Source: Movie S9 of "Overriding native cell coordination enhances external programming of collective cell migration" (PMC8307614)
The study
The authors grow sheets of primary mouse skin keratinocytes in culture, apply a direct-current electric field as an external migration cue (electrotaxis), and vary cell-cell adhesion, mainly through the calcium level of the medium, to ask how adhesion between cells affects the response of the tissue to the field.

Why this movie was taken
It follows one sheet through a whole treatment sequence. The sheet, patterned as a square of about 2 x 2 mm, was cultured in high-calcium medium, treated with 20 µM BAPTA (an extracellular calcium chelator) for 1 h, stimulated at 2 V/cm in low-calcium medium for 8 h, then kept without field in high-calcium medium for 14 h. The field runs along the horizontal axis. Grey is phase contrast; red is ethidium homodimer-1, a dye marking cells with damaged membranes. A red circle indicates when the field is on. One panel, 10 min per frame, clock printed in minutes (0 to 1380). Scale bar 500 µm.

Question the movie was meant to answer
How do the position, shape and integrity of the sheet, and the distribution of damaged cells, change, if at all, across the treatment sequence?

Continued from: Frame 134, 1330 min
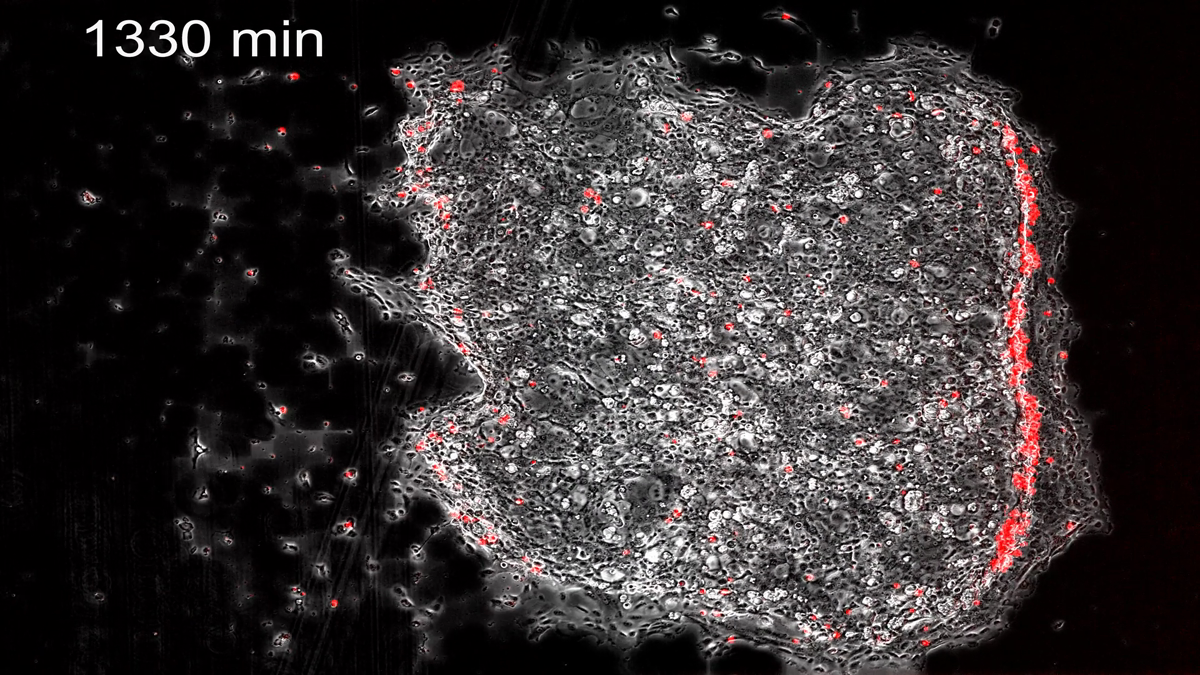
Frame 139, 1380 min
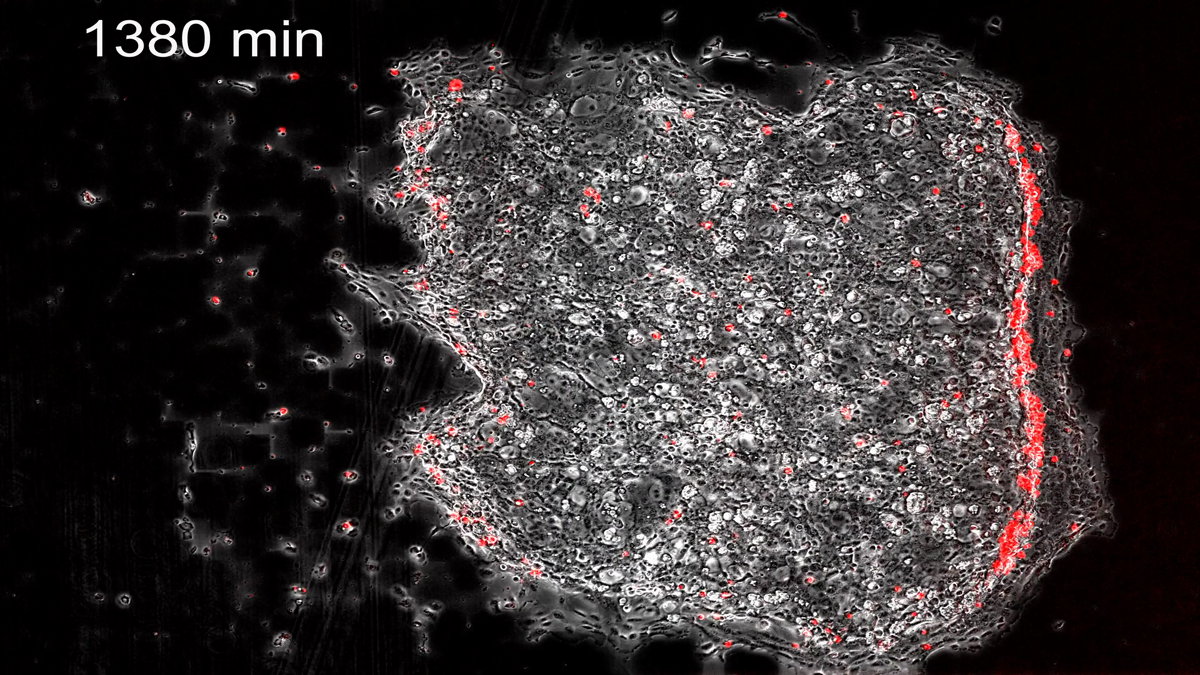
The rejoined keratinocyte sheet barely changes in these last 50 min. The damaged strip and the living band ahead of it advance only about 10–20 µm, clusters still in order, while interior marked cells stay put and the main trailing bay keeps its smooth, tense-looking rim. This fits the same slow, unsteered spreading.

One ethidium-positive cell or remnant passes between the stranded cells, covering roughly 1.2 mm from 1330 to 1370 min, at up to about 50 µm/min, before settling. That is far too fast for crawling, so a detached dead cell is probably being carried by the medium. Its changing positions are not new deaths, and where it came loose is not visible. An elongated cell, or closely joined pair, in the trailing bay rounds up and shifts by tens of µm, so not every stranded cell is immobile.

Overall, the sheet moved while its junctions were weakened and the field was on, and cohesion returned after calcium was restored. The front's injured strip neither spread noticeably nor was cleared; the cause of the injury remains unresolved.

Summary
Calcium-dependent cadherin junctions set how freely keratinocytes follow a field. At 0 min the sheet is gap-free and at rest. During the BAPTA hour, cells pull in and become individually outlined, as expected when junctions open. The field is on by 60 min, and directed flow follows, reaching about 2 µm/min and then settling near 1.3–1.4 µm/min: marked interior cells cover roughly 0.65–0.7 mm by 540 min, the front about 0.47 mm. The front initially lags, so the sheet shortens; it nearly keeps pace after 300 min. From 120–150 min, cells with damaged membranes accumulate at the front and form a nearly continuous strip by 390 min, while cells are stranded behind.

Flow has nearly stopped by 570 min, after the field goes off and calcium returns. From about 670 min, cells flatten, close up and rejoin over several hours, so cohesion recovers. The strip first slips back about 40 µm until around 700 min. Healthy cells form a band ahead of it, and the sheet spreads slowly without steering to 1380 min, gaining about a third in area and carrying the damaged strip forward about 0.13–0.16 mm.

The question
The movie answers clearly what happens, but only partly why. The sheet moves along the field, becoming roughly 8–10% shorter by 390 min and staying so to 610 min, with a ragged trailing edge and shed cells. It then becomes a rounded, lobed, cohesive epithelium with persistent trailing bays (1150 and 1380 min). Damaged cells, scattered at 0 min, concentrate at the front by 390 min and remain as a strip. Fewer, isolated ones accumulate in the interior and trailing margin during the field. After calcium returns, only the trailing margin shows a clear, modest gain, mainly from 970 to 1150 min; much of the apparent interior gain is signal uncovered as halos fade.

The authors' companion movies supply some controls. A BAPTA-treated sheet stimulated in low calcium advances its front about 0.56 mm in 8 h, but one given high calcium after BAPTA advances only about 0.14 mm, and an untreated high-calcium sheet does not advance its front. Low adhesion during stimulation, not chelation alone, therefore permits transport. A medium-calcium sheet not treated with BAPTA also develops front damage about an hour after the field starts, so chelation is not required for it. How crowding and the field share the blame remains open.

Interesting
1. A few unmarked cells sit on the rim's outer face before the field stops, and many more appear ahead of it from 550–570 min. They could be edge survivors or followers passing under or through it. The band is certain, its origin is not. Photoconverting edge or follower cells, with confocal sections, would distinguish these.

2. Frontal damage keeps growing after shortening nearly stops. Edge cells that retain adhesion may be crushed locally, or be specifically sensitive to the field. The asymmetry is clear; crushing is moderately plausible. Reversing the field, omitting it after BAPTA, varying chelation, and imaging front traction and junctions would test this.

3. Rejoining is slow here: halos fade over roughly five hours, whereas in the companion sheet given high calcium straight after BAPTA they halve within about 20 min. Eight hours of low calcium may let cells internalise or lose junction proteins, or crowding may delay flattening. The delay is clear, its cause speculative. Following E-cadherin and desmoplakin after low-calcium periods of different length, with and without the field, would test this.

